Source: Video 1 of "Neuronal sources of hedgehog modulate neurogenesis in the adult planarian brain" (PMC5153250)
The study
The authors use RNA interference, given by feeding, to knock down genes in the asexual freshwater flatworm Schmidtea mediterranea (strain CIW4). They ask which transcription factors and extracellular signals act on neurons and stem cells of the adult nervous system. Two homeobox transcription factor genes, nkx2.1 and arx, came from an RNAi screen for possible roles in neuronal specification, and whole-animal behaviour was examined.

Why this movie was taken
It is the negative control for two companion movies of nkx2.1(RNAi) and arx(RNAi) worms. Control worms were fed bacteria carrying the C. elegans unc22 sequence; the general RNAi schedule was a feeding every third day, six in total. Single view of whole live worms on a dark background, with no fluorescent marker. The test includes worms placed on their dorsal surface. Frame interval, playback speed, magnification and the day of filming are not stated; no clock, label or scale bar is seen in the first and last frames.

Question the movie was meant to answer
How do control worms move and hold their bodies, and what do they do when placed on their dorsal side?

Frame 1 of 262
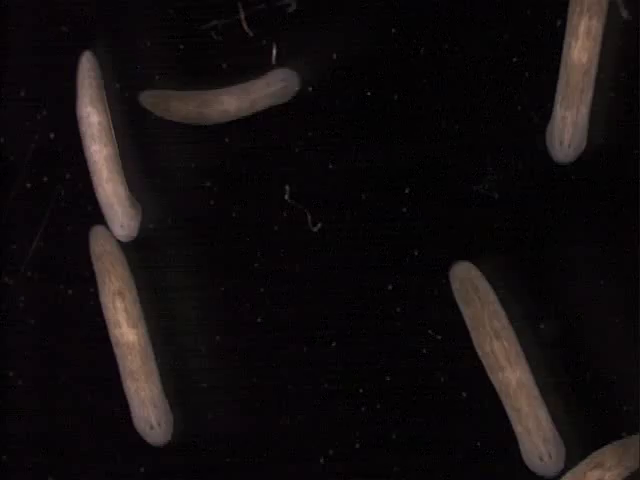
These control planarians carry a bilobed brain in the head, joined to two ventral nerve cords that run to the tail. In other work, planarians glide on beating cilia of the ventral epidermis over secreted mucus, while circular, longitudinal and diagonal body-wall muscle, driven by the nervous system, steers, shortens and twists the body. Neoblasts, the adult stem cells, keep replacing neurons, so losing a transcription factor needed for neuronal identity could gradually erode a circuit and alter behaviour. The unc22 RNA should have no planarian target, so these worms set the baseline for posture, gliding and righting. Righting is the sharper test, because an inverted worm must sense lost ventral contact and twist itself over.

At this moment most worms hold long, flat, nearly straight bodies with smooth margins, suggesting balanced muscle tone on the two sides. Paired eyespots on at least three heads show that those animals are dorsal side up. The worm lying crosswise bends gently. The paler, narrower worm, whose head touches another's tail, shows one clear eyespot and a sharp edge along its flank, so it is probably tilted or partly rolled; whether it is righting cannot be told yet. A single frame cannot show which worms are gliding.

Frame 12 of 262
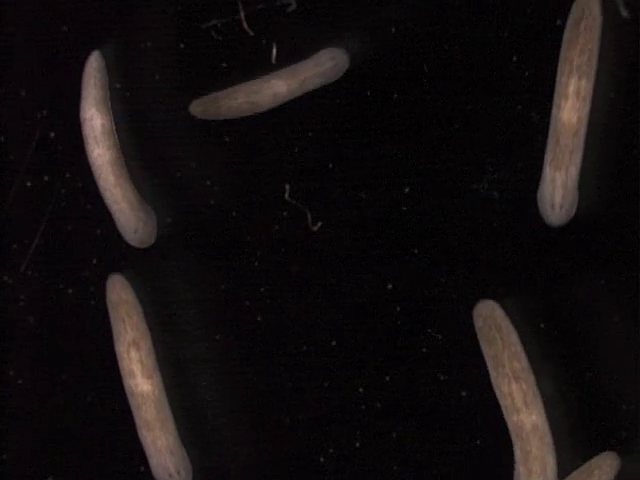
Four control worms, and probably a fifth leaving at the corner, are gliding head-first, each carrying its tail along at nearly the same pace as its head. The crosswise worm advances a little over a quarter of its body length and straightens its bend. Those seen whole keep nearly constant length, with no wave of shortening or inching. This fits propulsion by ventral cilia, with muscle mainly steering, although the cilia themselves are not resolved.

The lower worm beside the corner animal bends its front end away from its original line after its head comes close to that neighbour, perhaps an avoidance turn triggered by touch.

The paler worm behaves differently: its tail stays almost in place while its head swings sideways and the body curves, so body-wall muscle is probably contracting more on one side. The contact with its neighbour ended mainly because that neighbour glided away. It still shows its sharp flank edge, but a second, fainter eyespot now accompanies the clear one, so its head has probably rolled slightly toward level. This may be early righting, or just probing; it has not turned over.

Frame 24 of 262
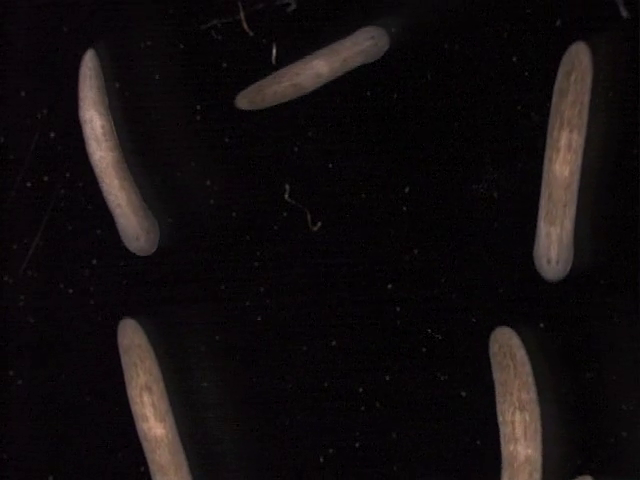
The control worms are still gliding steadily, each moving the whole body as one unit. The worm that shows both eyespots and the crosswise worm each advance by roughly a fifth to a quarter of a body length, with the tail keeping pace and little change in length. Continued travel without contraction waves strengthens the case for ciliary propulsion. The brief halts shared by all the worms are repeated frames, not pauses in behaviour.

The worm that turned earlier is leaving the field head-first. Its tail moves along the body and swings toward the new heading, so the bend passes back through the trunk. Muscle probably sets the curve while cilia carry the body along it.

The paler worm extends its head slightly while its tail stays nearly in place, so it lengthens by about 5% and its curve relaxes. Easing of longitudinal muscle is one possible cause. Its second eyespot now stands out about as well as the first, though both are dimmer than those of its gliding neighbours. The head is therefore close to level and is not rolling further, which weakens the idea that its earlier bend began righting.

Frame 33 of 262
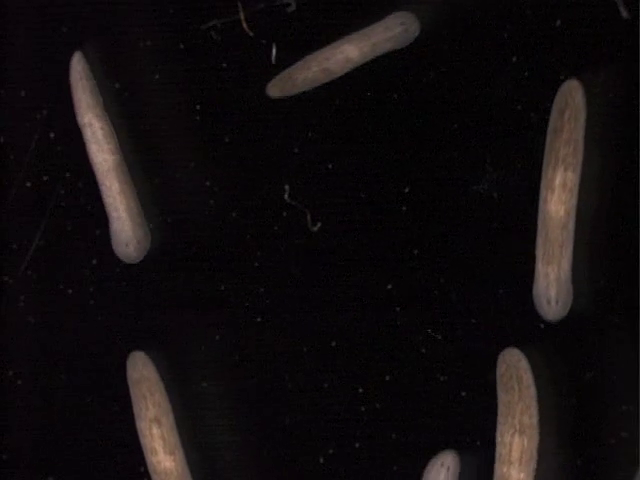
The control worms keep gliding without inching. The fully visible worm with two eyespots and the crosswise worm advance by roughly one-sixth to one-fifth of their length, their tails following at the head's pace and their length nearly unchanged. Steady ciliary thrust against balanced muscle tone remains the best explanation.

A head with paired eyespots enters beside the lower worm, so this animal is dorsal side up and gliding in the opposite direction. It may be a separate worm or that same neighbour's front end doubling back out of view; the hidden bodies leave this open.

The paler worm behaves differently again: its head and tail both shift sideways a little, its trunk straightens and its tail tapers more sharply. Sideways displacement without forward glide suggests reduced or uneven ventral contact, with muscle repositioning the body. Its flank edge persists near the tail, yet two dim eyespots now sit either side of the head's midline, so the head lies nearly flat and tilt alone does not explain why it fails to glide. It may be lying on its back, its eyes showing through the translucent head and its ventral cilia off the substrate, but this is a guess. It has not turned over.

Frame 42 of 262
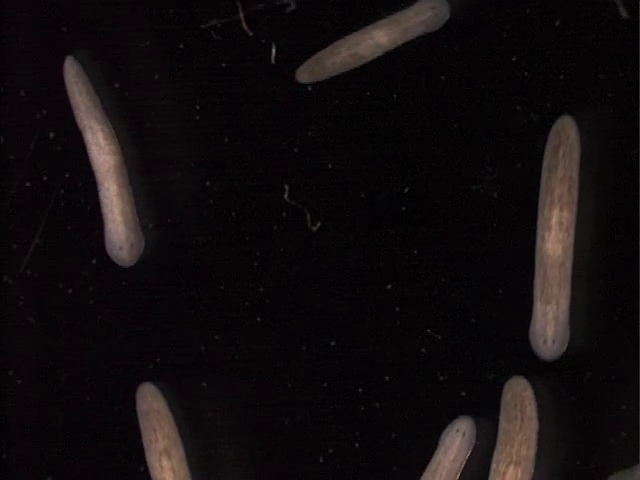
The control worms keep gliding smoothly, as expected if ciliary thrust remains steady. The fully visible worm with two eyespots advances about one-sixth of its length with its tail keeping pace, and the crosswise worm is starting to leave the field head-first. The former closes on the slower-moving tail ahead without turning or shortening, so a neighbour this close has not yet provoked avoidance.

The oppositely gliding worm extends further into view at a similar speed, curving its front end toward its neighbour, probably through one-sided muscle contraction. It shows a bright flank edge although its eyespots are still visible. A raised margin or slight tilt can therefore accompany gliding, so the similar edge on the paler worm says little about why it does not glide.

The paler worm again shifts both ends slightly sideways and forms a shallow S-bend, which suggests muscle contracting on opposite sides along the trunk. Its two eyespots are now about equally plain, so its head lies nearly level while it makes little forward progress. That fits a worm flat on its back better than one merely tilted. It does not turn over, so righting remains unseen.

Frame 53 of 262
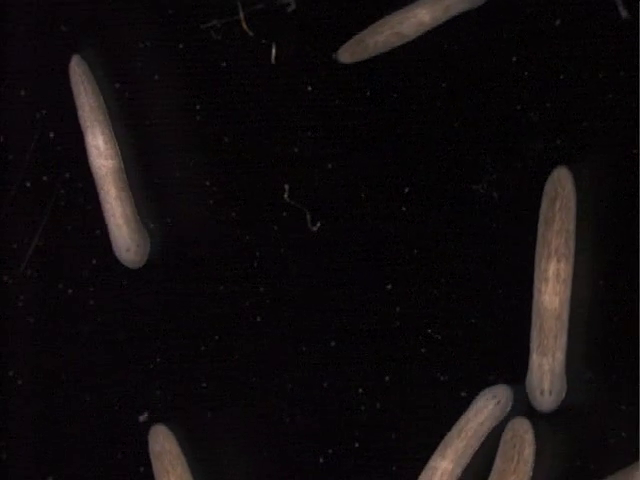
The gliding control worms keep their ciliary thrust and muscle tone steady even as they crowd together. The fully visible worm with two eyespots advances about one-fifth of its length with its tail keeping pace, again without shortening, and nearly catches the slower tail ahead.

The oppositely gliding worm continues at a similar speed while its front end bends further, around that tail and toward the oncoming head. One-sided longitudinal muscle contraction probably steers it. The two heads end almost side by side, but neither recoils or visibly turns away, so proximity alone has not triggered withdrawal; contact is not clearly shown. As this worm bends, its bright flank edge fades, consistent with a changing margin or tilt rather than loss of gliding contact.

The paler worm mostly loses its S-bend and shifts slightly sideways with little change in length, so its muscle tone is probably evening out. Both eyespots stay visible with about equal strength, so its head has neither rolled nor levelled further; it lies as flat as before and still does not glide. No turnover is seen.

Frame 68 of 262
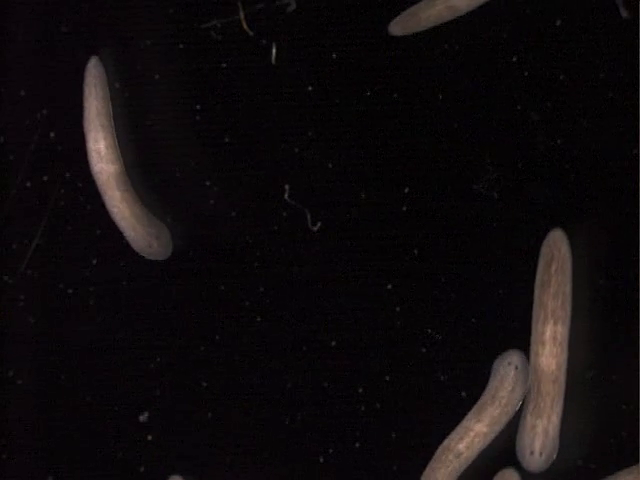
The control worms show that steering and gliding can change independently. The worm with two eyespots advances about a quarter of its length, its tail keeping pace and its length steady. The oppositely gliding worm reaches this neighbour's flank, then swings its head away from its crossing course to lie nearly parallel to it, while still moving forward. The resulting S-bend suggests longitudinal muscle contracting on opposite sides along the body. Their margins appear to meet, so touch is a likely cue, although water movement or chemical cues could contribute. The neighbour neither shortens nor stops, so this looks like local steering rather than an escape response.

The paler worm swings both ends toward its bright-edged flank while its mid-trunk stays nearly in place, deepening into a C-shaped bend. Stronger contraction along that flank probably causes this. As it bends, both eyespots dim and one ends weaker than the other, so the head probably rolls slightly from its level posture. The bend could precede a turn or a roll, but it has not righted.

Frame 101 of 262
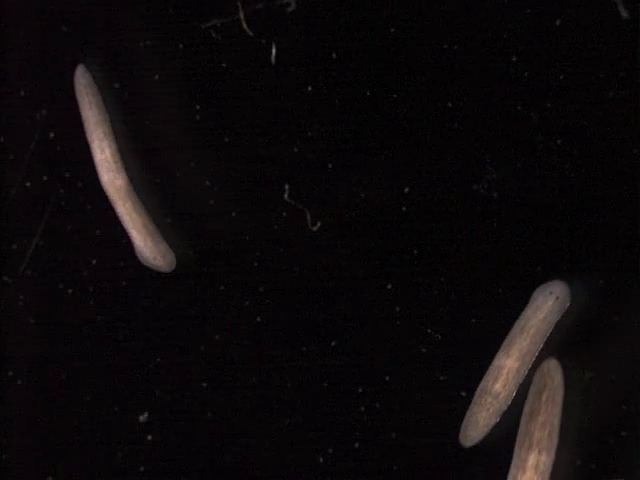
The oppositely gliding worm steers along its neighbour, then resumes its crossing course. Its head stays nearly parallel against that flank until the two-eyespot worm's tail has almost passed, then swings across behind the tail as the S-bend straightens. This timing suggests that contact, or pressing against a flank, held the heading while one-sided longitudinal muscle contraction set the curve. In another planarian, Dugesia japonica, animals reaching a wall likewise turn to travel along it (PMC4635015). The neighbour advances about half its length without recoil, and the crosswise worm leaves. The newcomer's whole body and tapered tail are now in view, showing that it is separate from the worm whose tail it rounded, which settles the earlier doubt. Its bright flank edge returns as it glides.

The paler worm loses its C-bend, and its flank edge fades as its body narrows by about a tenth and lengthens by about 4%, its head moving further forward than its tail. Longitudinal muscle has probably relaxed, perhaps with circular muscle squeezing, although a slight roll could also narrow the profile. Both eyespots show for most of the interval, so any roll is small. The C-bend therefore led to no turnover, and righting remains unseen.

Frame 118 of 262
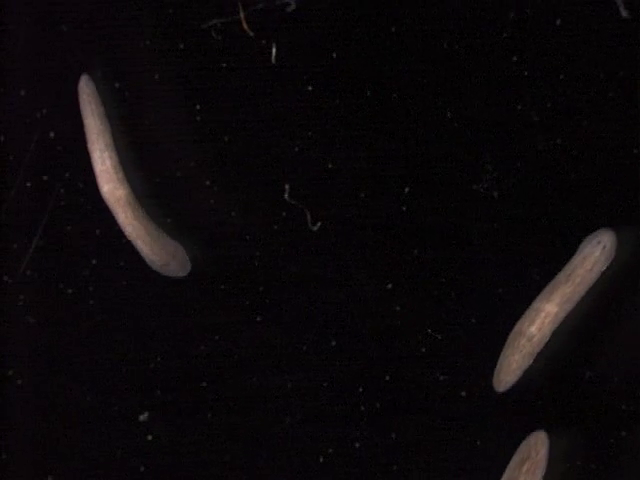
The paler worm begins reshaping its head, the part a planarian would need to twist and plant to right itself. At first its head stays narrow and only one eyespot is clear. Late in the interval the head spreads and swings away from the trunk's line, and the body takes up a smooth C-bend again at unchanged length, so longitudinal muscle on the inner flank is probably shortening while the other flank yields. Both eyespots show as the head spreads, then blur at the end; this dimming is too brief to show that the eyes have rotated out of view. They remain fainter than the crossing worm's, which fits my guess that this worm is inverted and its eyes are seen through the head. Its tail also creeps headward by about 4% of body length, so the movement is not only bending, but turnover has not happened.

The crossing worm, by contrast, glides about a third of its length with its length nearly constant, and its bright flank edge fades again. Free of its departing neighbour, it holds a nearly straight course, as expected if contact had prompted its earlier steering.

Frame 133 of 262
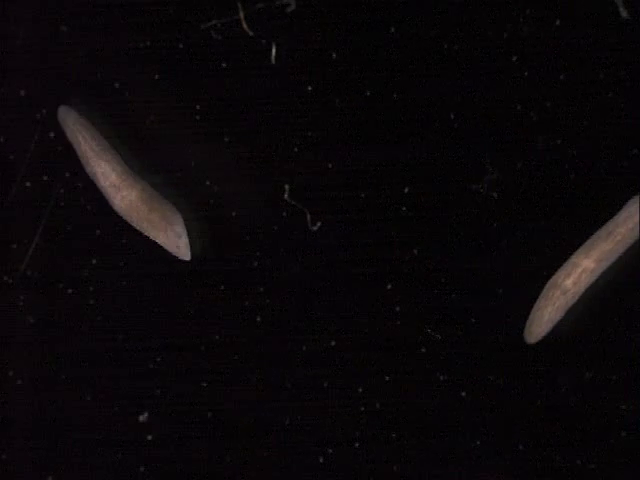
The paler worm goes from slow bending to a fast, muscle-driven twist, its strongest sign of righting so far. At first its C-bend only deepens as the head swings outward. Late in the interval, the rounded head becomes an angular wedge with a bright, oblique front margin, the tail whips sideways and the bend largely straightens. The body ends roughly 10–15% shorter and broader in front, which fits longitudinal muscle shortening the trunk while diagonal and circular fibres twist the head about its axis. The head shifts far less than the tail, so it may be anchoring the twist. The crossing worm's glide shows no jolt at that moment, so there is no sign that a water current pushed the tail.

The two eyespots stand out on the spread head and then lie near the oblique margin, so the head is probably rotating about its long axis. My guess that the worm is inverted remains open: eyes might show through the tissue from below. The trunk has not clearly turned over.

The crossing worm, meanwhile, keeps gliding out of the field with its tail following smoothly and only a gentle bend, so the twist is specific to the paler worm.

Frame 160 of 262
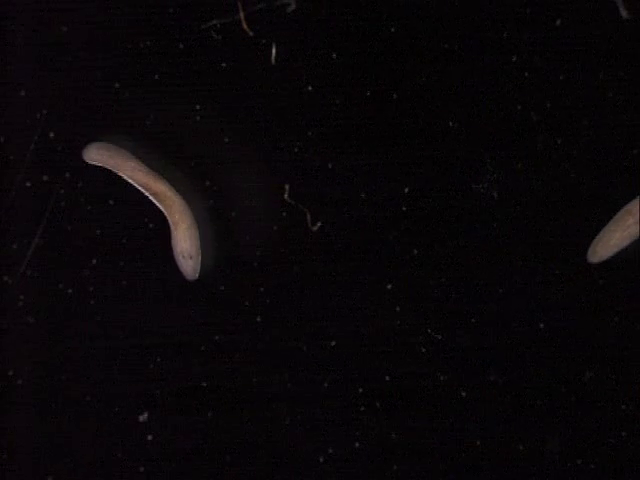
The paler worm now rights itself head-first. Early on, the whole body keeps shortening, by about another tenth, as the tail is drawn in toward the head, so strong longitudinal contraction probably powers the start of the turn. At the same time its head thins almost to an edge and bends away from the still broad, pale trunk. Both eyespots then come clearly into view, so the head is dorsal side up, while a narrow twist behind it joins the head to a trunk that has not yet turned. That twist passes tailward, and the browner dorsal surface replaces the pale one along the trunk behind it. This supports my guess that the worm had been inverted. Diagonal and longitudinal muscle probably rotates the head first, then successive trunk regions, guided by the head and nerve cords.

Once turned, the head probably grips with its ventral cilia and mucus and helps draw the rest around: late in the interval both ends move headward by over a tenth of body length. The bright flank edge still reaches close to the tail, so the hind end may not be fully level.

The other worm keeps gliding out of the field.

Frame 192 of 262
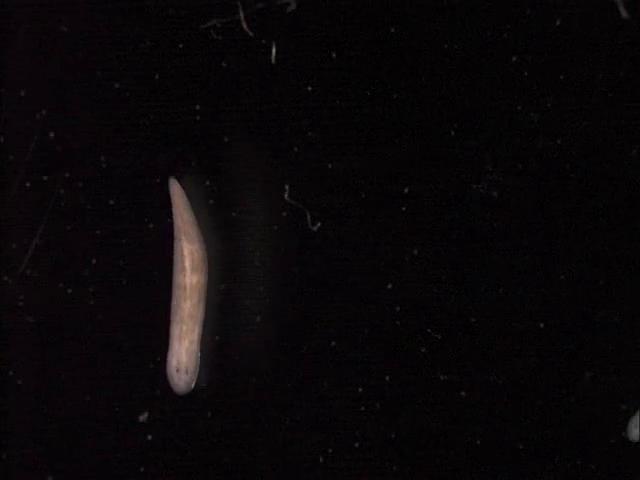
The righted head now pulls the twist out through the tail, and the worm finishes turning over and starts to glide. At first the hind end is still pale, broad and bright-edged, while the head, both eyespots up, speeds up and the tail lags, so the body lengthens by roughly a fifth. Ventral cilia on the turned front probably gain traction while longitudinal muscle relaxes. The pale patch then shrinks into the tail tip, the bright edge fades, and the tail becomes pointed as brown dorsal surface reaches it. This confirms that the hind end had not been level.

After that, the tail matches the head's pace, length holds nearly steady and the body straightens, with a pale midline along the trunk. This is the steady travel seen in its neighbours, so control worms can right themselves and then resume what looks like ciliary gliding.

The other worm glides out; later a rounded end appears at the field's edge, possibly another worm.

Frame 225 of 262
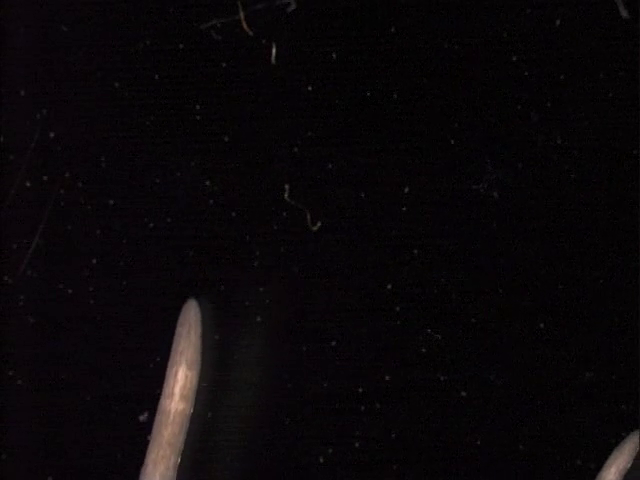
The righted worm keeps gliding, so turning over restored sustained locomotion rather than a brief burst of movement. Its tail travels more than half a body length headward, and while both ends are visible its length stays within a few per cent, with no inching. This fits ventral cilia now gripping along the whole body. The tail, narrow and skewed at first, becomes broader, rounder and symmetrical, probably as the last twist or uneven muscle tone resolves and the hind margin flattens.

The worm also recovers steering: its head bends toward its right side, probably through longitudinal muscle shortening on that flank, and the trunk follows the new heading. The bright edge along the outer flank comes and goes without slowing it, so a slightly raised margin can accompany good traction. The head then leaves the field.

The rounded end noted earlier does belong to another worm, which glides across the corner with its body following.

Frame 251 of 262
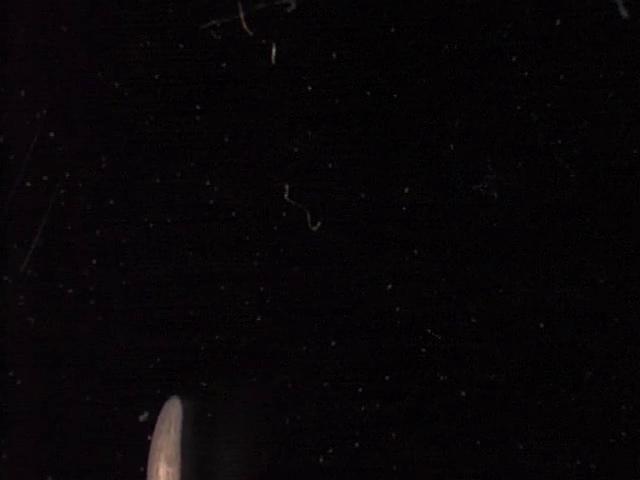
The righted worm keeps gliding at a nearly even pace, so its return to locomotion is holding up well after the turn. Its tail moves steadily headward, and the pale midline region, perhaps the pharynx area showing through the dorsal surface, stays about the same distance in front of the tail tip. The hind body is therefore neither stretching nor shortening in cycles, which fits propulsion by ventral cilia rather than inching. The tail follows close to the path already taken by the trunk, with a shallow curve probably set by mild one-sided muscle tone.

The small bright stretch on its outer flank disappears without a change in pace, and the tail tip becomes slightly skewed again, so the symmetry noted earlier was passing rather than a final resolved shape. Its head is out of view, so further steering cannot be judged.

The corner worm glides out tail last at a broadly similar speed, suggesting that the righted worm has regained ordinary control gliding.

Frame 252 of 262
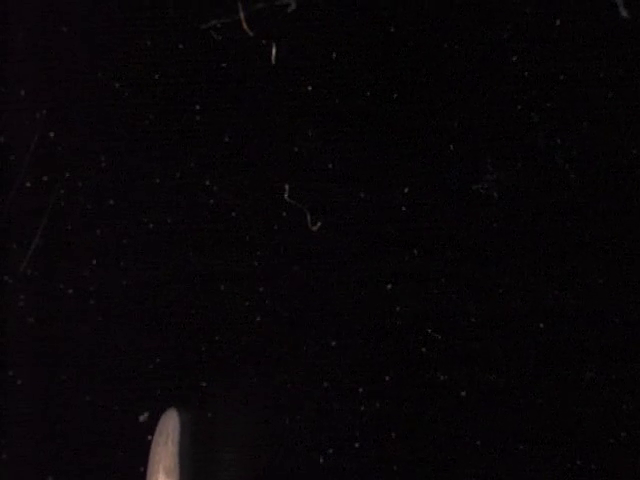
The righted worm is still gliding headward, and its behaviour has not visibly changed over this very short interval. Its tail slips a little further out of view, by less than its own visible width, while nearby debris stays put, so the worm itself is moving. The tail tip keeps its narrow, slightly skewed outline and shifts slightly sideways along the same shallow curve, as expected if ventral cilia pull the hind end along while mild one-sided muscle tone holds the bend. Neither curling nor a renewed pale, bright-edged flank appears, so there is no sign of the hind end rolling back.

With repeated frames in this movie, a single step cannot show whether the pace changed. Only the hind tip remains in view, so steering and head posture cannot be judged.

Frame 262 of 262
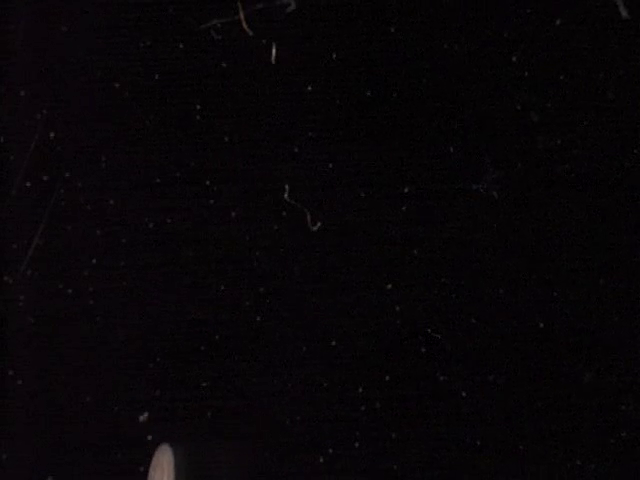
The righted worm is still gliding as the movie ends, with nothing to suggest that its recovered locomotion is fading. Its tail moves headward by roughly its own visible width in near-equal steps, apart from repeated frames, and drifts slightly sideways along the same shallow curve. Even travel without a halt or recoil fits steady thrust from ventral cilia, with muscle holding the mild bend. The tip now looks rounder and more even, but so little remains in view that this says little about muscle tone. No pale, bright-edged flank returns.

Over the whole movie, control worms glided smoothly at nearly constant length, steered around neighbours by bending, and the one apparently inverted worm turned head-first, then trunk and tail, before gliding away. That implies working circuits for sensing orientation, twisting the body and resuming locomotion, the baseline for judging nkx2.1(RNAi) and arx(RNAi) worms. Only one turnover was seen, so its typical speed among controls remains unknown.

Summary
Control planarians appear to combine two motor systems: ventral cilia probably drive gliding, while body-wall muscle under nervous control steers, shortens and twists the body. No cilia, muscle fibres or neurons are resolved, so these roles come from body movement and other work (PMC4799839, PMC4744845). Times are frame numbers because the interval is unstated.

In frames 1–68, most worms glided head-first at nearly constant length, tails keeping pace, without inching. In frames 53–101, one worm bent along a neighbour's flank, then straightened behind its tail.

The paler, inverted worm crept at less than a tenth of its neighbours' pace through frame 118, bending into S- and C-shapes that relaxed without turning it over. In frames 118–133, its bending gave way to a fast head twist, and between about frames 127 and 142 its body shortened by about a fifth. In frames 133–160, both eyespots came clearly up and the twist passed tailward. By frame 192, the worm had regained its length, pigmented dorsal surface had reached the tail and it was gliding; it steered in frames 192–225 and was still travelling at frame 262.

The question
The movie answers the question partly. Control worms hold flat, smooth-margined bodies and glide steadily, bending to steer, as frames 1–101 show clearly. The inverted worm rights itself head-first, then trunk and tail (frames 118–192), and glides away with normal-looking steering (192–262). Its final pace, in distance per frame, falls within the range of its gliding neighbours.

Its placement on its dorsal side was not filmed, and its early inversion is inferred. Two dim eyespots lay either side of its head's midline for much of frames 16–97, so the head was nearly flat, and no edge-on stage appears before the final twist brought the dorsal side up. The head must therefore have been ventral side up, with only slight rolls when one eyespot weakened. Only one worm rights itself, so success rate and variability are unknown, and without a frame interval neither absolute gliding speed nor righting time can be measured. Comparison with nkx2.1(RNAi) and arx(RNAi) worms needs the companion movies.

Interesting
1. Righting came after a long period of weak bending, including a C-bend that relaxed (frames 68–101), before the fast twist and shortening (about 129–142). The worm may need to reach a threshold or find a head grip. Confidence is low with one worm. Timed inversions of many worms, with and without a head, would test whether the brain or head anchoring starts the twist.

2. One worm held its heading along a neighbour's flank and swung away only as that tail passed (frames 68–101). Contact may guide steering. In Dugesia japonica, worms that reach a wall turn to travel along it, and headless animals also end up at walls (PMC4635015), so this might not need the brain. I am fairly sure of the sequence, but less sure of touch as the cue. Inert worm-shaped obstacles, with or without worm mucus, would separate touch from chemical cues.

3. The twist passed tailward, and headward travel increased before the tail had turned (frames 133–192). Turned regions may regain ciliary traction and help pull the rest over. Confidence is moderate for the order and low for the mechanism. Impairing cilia by RNAi, or tracking particles beneath inverted worms, would test it.

